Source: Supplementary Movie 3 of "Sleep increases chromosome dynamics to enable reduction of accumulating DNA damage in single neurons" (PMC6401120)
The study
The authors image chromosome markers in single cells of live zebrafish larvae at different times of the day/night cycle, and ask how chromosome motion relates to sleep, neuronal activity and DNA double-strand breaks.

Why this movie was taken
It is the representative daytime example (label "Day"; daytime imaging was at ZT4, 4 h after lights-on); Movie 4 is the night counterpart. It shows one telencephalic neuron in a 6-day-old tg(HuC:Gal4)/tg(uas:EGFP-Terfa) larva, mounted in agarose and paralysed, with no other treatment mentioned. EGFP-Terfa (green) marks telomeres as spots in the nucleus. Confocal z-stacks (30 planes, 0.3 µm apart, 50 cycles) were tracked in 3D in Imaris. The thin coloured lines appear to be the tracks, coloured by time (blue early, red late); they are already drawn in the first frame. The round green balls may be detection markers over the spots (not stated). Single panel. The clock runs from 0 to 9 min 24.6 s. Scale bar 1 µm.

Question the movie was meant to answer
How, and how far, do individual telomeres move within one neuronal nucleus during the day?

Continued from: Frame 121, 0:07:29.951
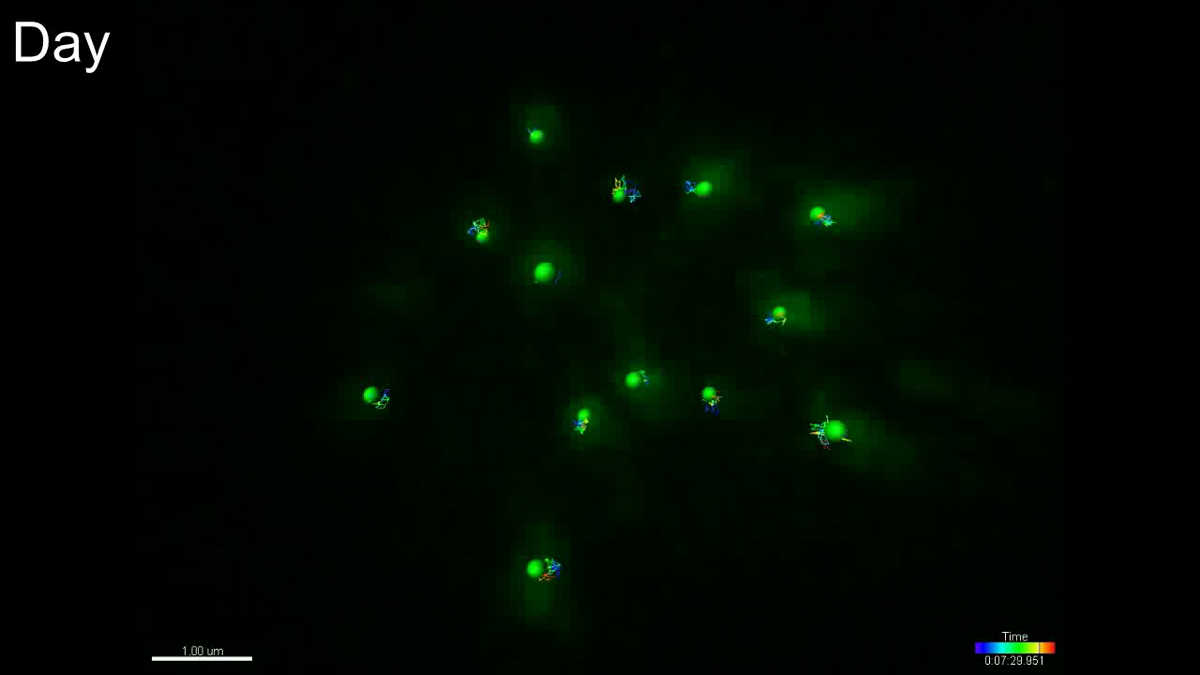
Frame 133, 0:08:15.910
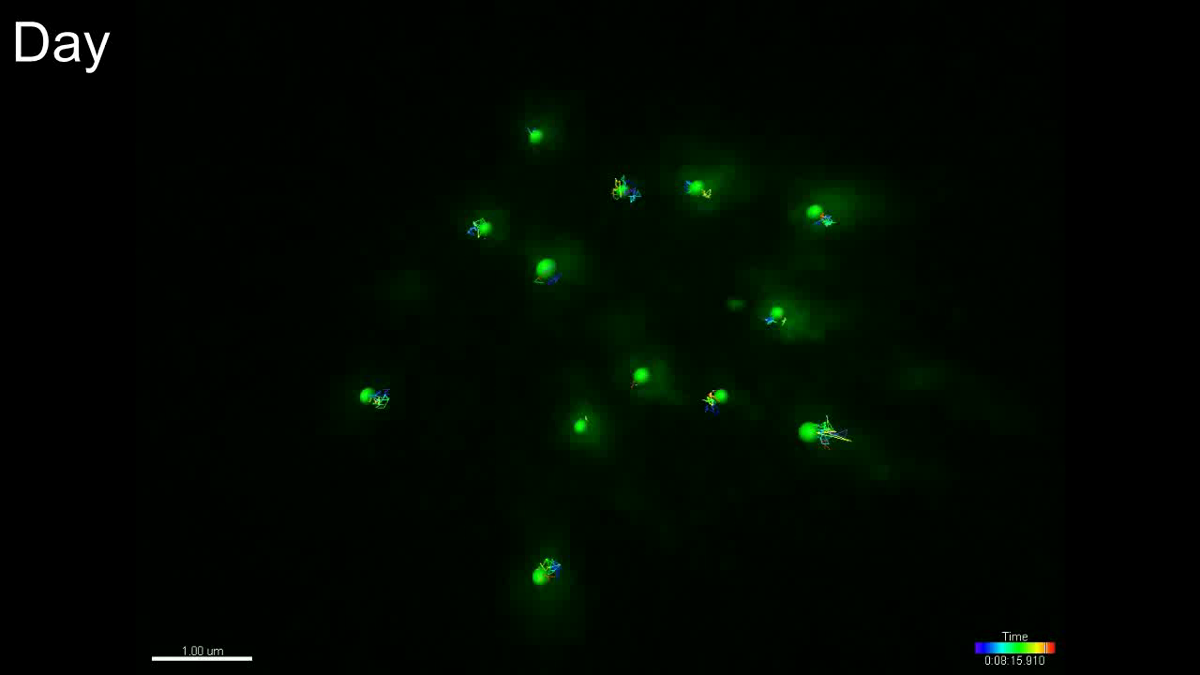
The telomeres gain little ground across the nucleus, even without the edge telomere. The other twelve shift by only about 0.07 µm in projection over 46 s, against roughly 0.12 µm expected if their single-cycle steps of about 0.06 µm were uncorrelated. One mobile end therefore does not create the effect. Confinement explains it, but so would steps made largely of placement error around nearly fixed positions, and the movie cannot separate the two here.

The outlying telomere moves about 0.15 µm outward, then back across its track, which fits an elastic restraint. In contrast, an inner one creeps about 0.1 µm, perhaps with relaxing chromatin. The former close neighbours first widen to about 0.9 µm, then narrow to about 0.75 µm, so their separation is partly reversible.

In the last cycle, the edge telomere moves about 0.15 µm to the inward side of its tangle while a previously still neighbour jumps 0.12 µm toward it. They end about 0.95 µm apart, probably another transient approach. A faint unmarked spot also appears; it may be an untracked telomere, but one cycle cannot identify it.

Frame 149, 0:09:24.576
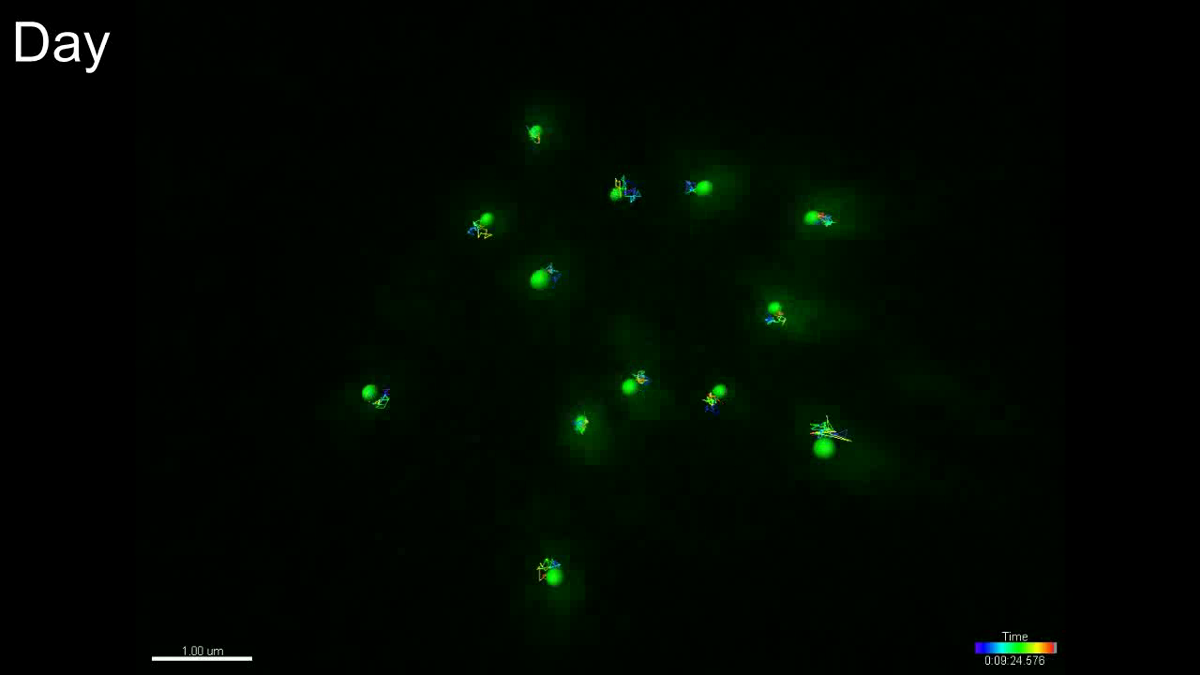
The chromosome ends finish the daytime recording in the neighbourhoods where they began, on chromatin that gives locally without letting the arrangement change. Over these 69 s their root-mean-square displacement is about 0.10 µm in projection, or 0.09 µm without the edge telomere, against roughly 0.16 and 0.15 µm expected from uncorrelated steps. Restraint fits, with placement error probably adding to the gap.

The edge telomere jumps about 0.17 µm, partly returns, then moves out again, ending off its usual line with no later cycle to test its return. Its approach to its neighbour was transient: they now lie 1.2 µm apart. An inner telomere shuttles about 0.1 µm out and back before leaving again, while another stays still for four cycles, then jumps about 0.13 µm; switching between local contacts is possible. The former close neighbours dip to about 0.7 µm and end nearly 0.9 µm apart, so that spacing fluctuates.

The faint unmarked spot is gone one cycle later, weakening its reading as a telomere. Whether this mobility is specific to day needs the night counterpart.

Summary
Telomeres in this neuronal nucleus jiggle locally, probably because thermal and ATP-dependent forces push on chromatin that its own polymer chain and attachments restrain. From 0:00, thirteen EGFP-Terfa foci move independently, typically by 0.05–0.08 µm per 11.5 s cycle in projection. Their common drift and rotation are smaller than independent steps alone would leave, so the positions have evidently been aligned before display; the movie shows motion within the nucleus and says nothing about how still the nucleus was. The telomere near the edge of the group ranges farthest, running about 0.30 µm inward by 0:46 and making steps of 0.20–0.35 µm before 7:30, yet it repeatedly turns back. Others pause, jump or creep; two slow shifts around 4:03 partly reverse by 4:38. Quieter and livelier stretches alternate without a clear trend. By 9:24.6 all foci remain in their starting neighbourhoods, with no lasting pairing or splitting seen. This fits restrained motion with slow local relaxation, although tethering itself is inferred.

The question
In this daytime nucleus, telomeres make uneven, local fluctuations. Comparing 0:00 with 9:24.6, their root-mean-square displacement is about 0.14 µm and the largest is about 0.22 µm. Uncorrelated single-cycle steps would give roughly 0.46 µm, but this overstates the case for confinement, because placement error enlarges single steps and makes them reverse. Averaged over the movie, displacement grows from about 0.07 µm over one cycle to 0.08 µm over 46 s and 0.12 µm over about 6 min: it slows but does not level off. Steps also tend to oppose those two or more cycles earlier slightly more than error alone predicts. Both point to restraint, modestly, and resemble the subdiffusive motion of loci in human cells (PMC10022681). The movie answers the question partly: distances are projected, localisation error is unknown, and faster motion is unsampled. It cannot show whether this is typical of daytime, or how it relates to sleep or activity.

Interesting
First, one edge telomere swings by up to 0.35 µm, while an inner one ends almost where it began. The extra mobility lies mostly along the edge telomere's elongated blur, about 0.11 µm per step against 0.05 µm across it, close to the others. It could be slack chromatin moving in depth, or depth error. Confidence in a real tethering difference is low; label the lamina and image fixed nuclei to measure error.

Second, two close neighbours begin about 0.6 µm apart, approach to 0.5 µm, then separate to just over 0.9 µm. Local chromatin may settle into new arrangements over minutes. Confidence is low to moderate, since the spacing fluctuates; longer 3D recordings with neighbouring loci labelled would test it.

Third, only thirteen foci are marked, against about 100 telomeres expected in a diploid zebrafish nucleus. A few faint, unmarked foci persist through the movie, so some ends are probably detected but untracked; clustering could hide many more and make neurons move chromosome ends as groups. The count is sure, the cause is not; telomere FISH with super-resolution imaging in the same cell type would separate them.

